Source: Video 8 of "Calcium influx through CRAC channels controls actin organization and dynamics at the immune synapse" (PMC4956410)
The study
The authors let human T cells (the Jurkat line and primary cells) settle and spread on coverslips coated with anti-CD3 antibody, which stimulates the T cell receptor and produces a flat contact resembling an immune synapse. They image actin, the ER and calcium channel proteins at this contact while changing the calcium in the bath.

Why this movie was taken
It uses a primary human CD4+ T lymphoblast on anti-CD3 alone, without the integrin ligand ICAM-1, as a companion to a movie with ICAM-1. The cell expresses Lifeact-GFP, which labels F-actin (shown in grey; brighter means more signal). Three panels, side by side, give the external calcium in mM, in the order applied: left, 0.5 Ca, after spreading; centre, 0 Ca, 4.3 min after switching to calcium-free solution; right, 2 Ca, 2 min after switching to 2 mM calcium. Spinning disk confocal; each image is a maximum projection of 3 planes 0.25 µm apart, acquired every 2 s. Playback 40x; no clock is printed. Scale bar 5 µm. The paper calls the outer actin zone the lamellipod and the zone inside it the lamella.

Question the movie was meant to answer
Do the arrangement and movement of F-actin at the contact differ between the three calcium conditions, and if so, how and where?

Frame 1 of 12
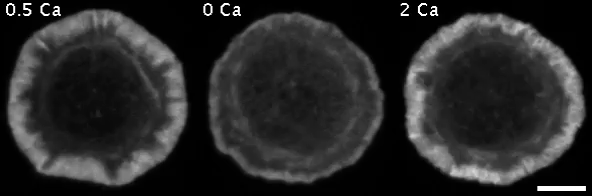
This T cell is pressed flat against anti-CD3, which engages its T cell receptors and mimics the antigen-presenting side of a synapse. In other work, receptor signalling drives Arp2/3-dependent branching of actin at the edge; this network pushes on the membrane and flows inward, giving way to a lamella where actomyosin arcs run around the cell and then to an actin-poor centre. The same signalling empties ER calcium stores, so STIM1 opens Orai1 channels and calcium enters from the bath. Changing bath calcium on one cell therefore asks whether that influx feeds back on actin.

At 0.5 mM the cell holds F-actin mainly in a dense lamellipod about 2 µm wide, broken by radial clefts, with a faint arc in the lamella and a nearly empty centre. Without calcium the lamellipod is reduced to a thin, dimmer rim, while the lamella and centre carry relatively more F-actin in faint concentric bands. At 2 mM the thick lamellipod is present again, so bleaching cannot explain its earlier loss. The footprint stays near 18 µm throughout, so the cell has rearranged its actin without losing its spread contact. Whether flow also differs needs later frames.

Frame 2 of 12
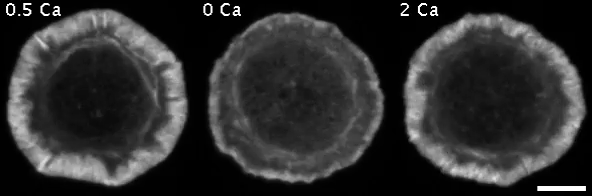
With calcium available the T cell is remodelling its actin inside a nearly fixed footprint, and signs of inward flow appear. At 0.5 mM the lamellipod's radial texture shifts inward by a few tenths of a micron while the outer margin holds, as expected if assembly at the edge is balanced by retrograde flow and disassembly. The cleft at the lower left narrows, a bright radial bundle now lies beside it, and another stands out at the upper left; these may be parallel, formin-built filaments embedded in the branched network. In the upper-right lamella a second arc has appeared about 0.8 µm outside the first, so new bundles form behind those already there. Myosin, the likely organiser, is not labelled.

Without calcium the rim stays thin. The concentric bands bordering the centre look more distinct, partly because the first image was softer, and the left-hand band lies only about 0.1 µm further in. At 2 mM the lamellipod remains thick, with its radial streaks rearranged, and an arc brightens in the lower lamella about 0.2 µm further inward. One interval is too short to compare speeds.

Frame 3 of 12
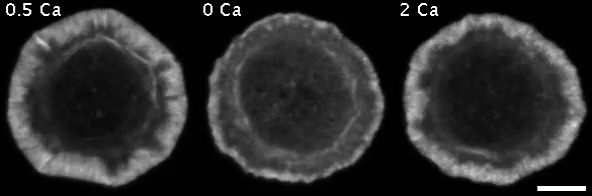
With calcium in the bath, the T cell replaces one lamellar arc with another while its edge stays almost stationary. At 0.5 mM the older, straight upper-right arc has faded, and the arc that lay outside it is now the boundary of the lamella, about 0.15 µm nearer the centre than before. The border therefore looks more angular because a new arc with a corner has taken over, rather than because the old one was pulled taut. The lower-left bundle, bright along its whole length before, is bright mainly at its inner end, and the cleft beside it has almost closed; its older actin may have flowed inward while branched network filled in behind, although it could instead be splaying apart at its tip.

At 2 mM the lower lamellar arc stays bright and moves inward by about a quarter of a micron, so the restored cell also carries bundled filaments toward its centre. Without calcium the thin rim and inner bands persist, and the left-hand band moves by only about 0.05 µm. That suggests slower transport without influx, though two intervals are few.

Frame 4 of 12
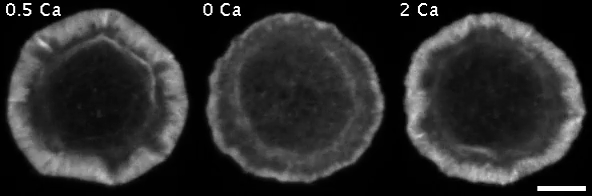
With calcium, the T cell's actin continues to move inward behind a steady edge, most clearly in the lamella. At 0.5 mM the upper-right arc has become more continuous and cuts the corner it made before, and both its upper-right and right-hand parts lie about 0.15 µm nearer the centre. A contractile bundle shortening under tension would do this, as would inward flow carrying the arc, and both may be acting. The lower-left radial bundle has largely dispersed while the upper-left one persists, so individual bundles turn over at different rates.

At 2 mM the lower arc persists and has moved inward by another quarter of a micron, and the lamellipod has partly filled a thin gap on its left side, beside a newly bright oblique bundle, which fits local regrowth of branched network.

Without calcium, short bundle segments in the inner band have faded into a more diffuse ring. Filaments may be disassembling or spreading apart, though this panel dims by about a tenth overall, which could reflect a small focus change. The ring creeps inward by roughly 0.1 µm on the left, so transport continues without influx but covers less ground.

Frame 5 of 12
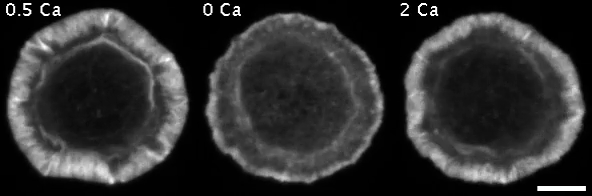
At 0.5 mM calcium, the T cell now has a lamellar arc along much of its circumference, with new segments on the left and lower left, while the older upper-right and right-hand arcs move inward by a further 0.15 µm. The lower-left segment is kinked and hooks outward to meet the inner base of the lamellipod, in line with a radial bundle. In other work, linear filaments built by formins at the synapse edge supply T cell arcs, which need myosin II for their organisation (PMC5560663); this hook probably shows such a hand-over, though its assembly was not resolved. Lamellipod and lamella both brighten by about a quarter or more, while the centre barely changes, so F-actin has probably accumulated, although a small focus shift could contribute.

At 2 mM the lower arc moves further inward and dims, and a new segment appears about 0.7 µm outside it. Faint arcs now border the lamella at the upper right and left as well, so the restored cell is building a similar pattern.

Without calcium, the inner ring's segments are distinct again, with little movement, while the rim stays thin. This panel has regained its brightness, so some of the previous fading was probably focus.

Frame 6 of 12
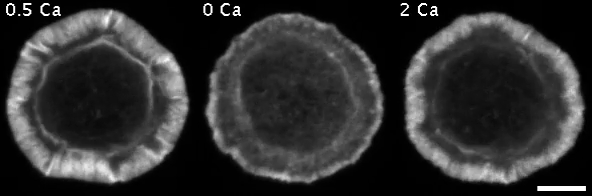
At 0.5 mM calcium, the T cell is joining its lamellar arc segments into a nearly complete ring and drawing them inward. The lower-left segment has straightened and now runs smoothly into the left-hand arc, keeping only a short hook at its lower end, as expected if newly delivered filaments are pulled taut; this supports the proposed hand-over from radial bundles, although myosin remains unseen. Along the lower side a fresh band is separating from the inner base of the lamellipod and has moved about 0.3 µm toward the centre. The right-hand arc dims slightly and moves in by less than 0.1 µm, leaving a wider actin-poor gap outside it. The lamellipod behind the steady edge keeps its lower-right cleft and flanking bundles, while a radial bundle on the right sharpens.

At 2 mM, the older lower arc fades and the segment outside it takes over, lengthening up the left side, while the oblique bundle there has dispersed. Arcs are thus replaced from the outside here too.

Without calcium, the thin rim barely changes and the inner ring moves by only about 0.05 µm, with no comparable joining or straightening of arcs.

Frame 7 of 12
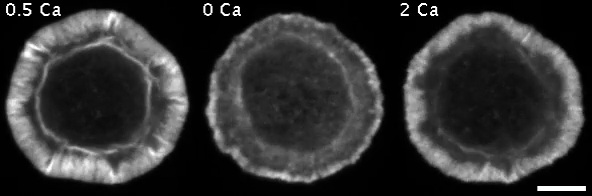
At 0.5 mM calcium, the T cell has closed its lamellar actin into an almost continuous ring that moves inward as it forms. The right-hand arc that had dimmed is bright and narrow again, and the lower segment has sharpened and pulled clear of the lamellipod, leaving mainly the lower right diffuse. The lower arc lies about 0.2–0.3 µm nearer the centre and the right-hand and left-hand arcs about 0.15 µm, while the upper-right part hardly shifts. Flow, contraction or both could carry it; myosin is unlabelled. At the upper right, a faint bridge has condensed into a forked strand linking the ring's corner to the inner lamellipod. It resembles the earlier lower-left hook and may be another hand-over site pulled taut by myosin. The right-hand radial bundle now borders an opened cleft.

At 2 mM the lower-left arc moves inward by about 0.15 µm beneath a thick lamellipod, a segment at the lower right brightens, the left arc fades and the upper-right one becomes thinner and straighter. Individual arcs there come and go.

Without calcium, the thin rim is unchanged and the diffuse inner ring moves in by no more than 0.1 µm, with no comparable condensation.

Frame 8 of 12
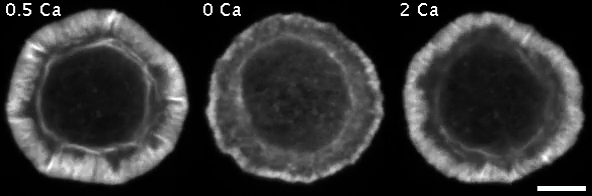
At 0.5 mM calcium, the T cell appears to be feeding a radial strand into its lamellar ring. The forked strand that reached from the ring's upper-right corner toward the lamellipod has bent round, and one branch now runs nearly alongside the right-hand arc, almost a micron outside it. This reorientation supports the proposed hand-over from radial bundles to arcs; myosin pulling and inward flow could each turn the strand. The upper-right ring is also visibly doubled, so arcs are arriving in succession while the older ring keeps moving inward, by about 0.2 µm along its lower side and 0.1 µm or less elsewhere. At the lower right, the lower arc reaches further round and the actin-poor gap between it and the lamellipod has widened. A radial bundle has sharpened on the left.

At 2 mM, the lower-left arcs are clearer and partly doubled, and the inner one has moved in by about 0.3 µm on the left. A bright radial bundle appears at the lower right, so arc formation has picked up again.

Without calcium, the thin rim and diffuse ring persist, the ring creeping inward by up to 0.1 µm, with no strand turning or joining it.

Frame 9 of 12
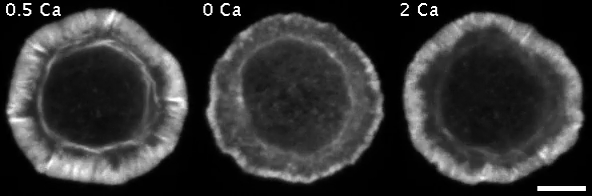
At 0.5 mM calcium, the T cell continues to fold radial actin into its lamellar ring. The strand that had bent alongside the right-hand arc now forms a longer parallel arc, still hooking outward at its lower end, so the ring is doubled along its upper and right sides. This new arc is already about 0.2 µm nearer the centre, as is much of the lower arc, which fits inward flow or contraction carrying captured filaments. The case for hand-over from radial bundles to arcs is stronger, with myosin probably aligning the filaments. The lower arc runs more smoothly toward the right, and the lower-right cleft has partly filled, so that clearing was transient.

At 2 mM, the lower-right arc has faded and the lower one has splayed, while new curved strands link the lamella to the lamellipod. The bright lower-right bundle has broadened and its peak lies roughly 0.3–0.4 µm further inward, consistent with retrograde flow, although uneven dispersal could also shift it.

Without calcium, the thin rim and inner ring persist with only about 0.05 µm of inward movement and no visible strand capture.

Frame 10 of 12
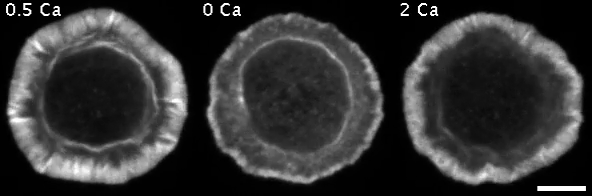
At 0.5 mM calcium, the T cell is replacing part of its lamellar ring with newly captured actin. On the right, the outer arc derived from the radial strand is now the brighter one and lies another 0.1–0.15 µm inward, while the older arc inside it has faded into a diffuse band. The ring here is being renewed from outside as its oldest part disassembles. The lower arc remains bright and has moved in by about 0.2 µm more. A thin filament now joins the new right-hand arc to the bright radial bundle in the lamellipod, a visible link of the kind that hand-over requires.

Without calcium, the inner ring has become narrower, brighter and more continuous, most strongly along the top and left, while moving inward by only about 0.1 µm. The rim has not brightened, so sharper focus alone is an unlikely explanation: bundling seems possible without calcium influx, perhaps through residual myosin activity. The thin rim still supplies no visible strands.

At 2 mM, the lower-left arc has lengthened and drawn inward while the lower-right bundle has dispersed, so remodelling remains patchy behind the thick lamellipod.

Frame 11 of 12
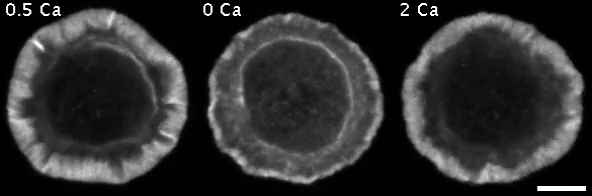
At 0.5 mM calcium, the T cell has dismantled much of its lamellar ring while keeping the recently captured arc. The lower arc, which had travelled more than a micron toward the centre since it left the lamellipod, fades abruptly at the end of that path; the left arc and the older right-hand arc are nearly gone too. Inward transport followed by rapid disassembly or debundling fits this sequence, and lamellipod bundles remain crisp, which argues against defocus. The right-hand arc moves in slightly. The thin filament joining it to its radial bundle is no longer visible, although the arc's lower tip still kinks toward that bundle. Outside the arc, the inner lamellipod at the upper right has cleared, widening the gap. The recurrent upper-left bundle brightens again, and a bundle at the lower right persists.

At 2 mM, the lower-left arc has also dispersed after moving inward, leaving a diffuse lamella inside the thick lamellipod.

Without calcium, the inner ring stays narrow and continuous, shifting by about 0.05 µm or less, with a thin rim. Its persistence and slow movement, while the calcium-fed arcs travel and vanish, suggest slower lamellar turnover without calcium influx.

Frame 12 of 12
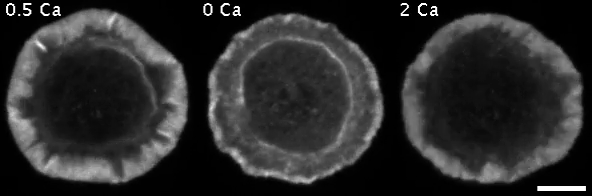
With calcium, the T cell keeps turning over its lamellar actin behind an intact lamellipod. At 0.5 mM, the surviving right-hand arc dims and its upper part moves inward by about 0.15 µm, while the gap outside it widens as the inner lamellipod there thins further; the lower and left remnants become more diffuse. At 2 mM, lamellar arcs are barely detectable, though the panel is about a fifth dimmer and smoother, so weak ones may be hidden. Its outer border has hardly moved.

Without calcium, the ring keeps its radius and gains a slight corner at the upper right, while the speckles at the centre change as much as in earlier intervals. The cell is still remodelling, slowly, inside a stable ring.

Overall, calcium removal thins the lamellipod and leaves relatively more actin further in; restoring calcium rebuilds the lamellipod. Lamellar arcs move inward by about 0.1 µm per frame at 0.5 mM but only about 0.03 µm without calcium, and by up to about 0.09 µm for the clearest arcs at 2 mM. Influx therefore accompanies both a broad lamellipod and faster centripetal actin movement; Arp2/3 and myosin, the likely agents, are not labelled.

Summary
This T cell, spread on anti-CD3, keeps an 18 µm contact while calcium changes how F-actin is distributed and how fast it moves. In other work, Arp2/3 branches actin at the edge while formin-built filaments supply arcs farther in (PMC6624021); only F-actin is labelled here. No clock is printed; if each frame is one 2 s acquisition, each clip lasts about 22 s.

- 0.5 mM, after spreading: The lamellipod stays about 2 µm wide. Arcs form at its inner base, join into a nearly complete ring by frame 7, double on the right by frame 9, and travel inward as they age. The lower arc moves 1.2 µm toward the centre (frames 5–10), then fades abruptly in frame 11.
- 0 Ca, 4.3 min after the switch: The lamellipod is already a thin, dim rim (about 0.75 µm) in frame 1, with relatively more F-actin further in. Faint inner bands become a sharp ring by frame 10, weak at the lower left, while creeping inward.
- 2 mM, 2 min after the switch: The thick lamellipod (about 1.5 µm) is back in frame 1 and persists, while weak arcs form, move inward and disperse.

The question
Both arrangement and movement differ. Without calcium the cell loses most of its lamellipod and keeps relatively more F-actin in the lamella and centre; calcium return restores the lamellipod (all frames). Lamellar arcs move inward by a median of about 0.10 µm per frame at 0.5 mM, 0.03 without calcium and 0.06 at 2 mM (0.09 for the clearest arcs). At 2 s per frame these are roughly 0.05, 0.02 and 0.03–0.045 µm/s. The slowing without calcium is clear; recovery at 2 mM is less certain because arcs there are faint. Lamellipod texture also moves inward with calcium, apparently faster than the arcs, but it changes too quickly for a firm speed. A Jurkat synapse study found mean centripetal actin flow near 0.09 µm/s, slowing toward the centre (PMC2912367). The ICAM-1 companion movie gives the same order (0.12, 0.04 and 0.06 µm per frame). Each movie follows one cell, and the switches themselves are not shown.

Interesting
1. New arcs repeatedly appear outside older ones and replace them: at 0.5 mM at the upper right (frames 2–3) and right (frames 7–11), and at 2 mM below (frames 5–6). A radial strand bends into the right-hand arc (frames 7–9), so arcs may be supplied by lamellipod bundles. Confident of the succession, moderately of the hand-over. Test: image formin mDia1 and myosin IIA at 1 s or faster, and deplete mDia1.

2. Without calcium the inner ring sharpens and brightens between frames 9 and 10 while the rim stays the same and inward movement stays slow. Bundling may therefore need little calcium influx, whereas fast transport needs more. Confident of the sharpening, unsure of the cause. Test: image myosin IIA and inhibit it with para-nitroblebbistatin in calcium-free medium.

3. At 2 mM the lamellipod recovers but arcs stay fainter than at 0.5 mM (frames 7, 9, 10). Arc supply may lag lamellipod recovery, or higher calcium may favour disassembly. Low confidence, and the last frame is soft. Test: follow cells longer after return to 0.5 or 2 mM, with a calcium indicator.

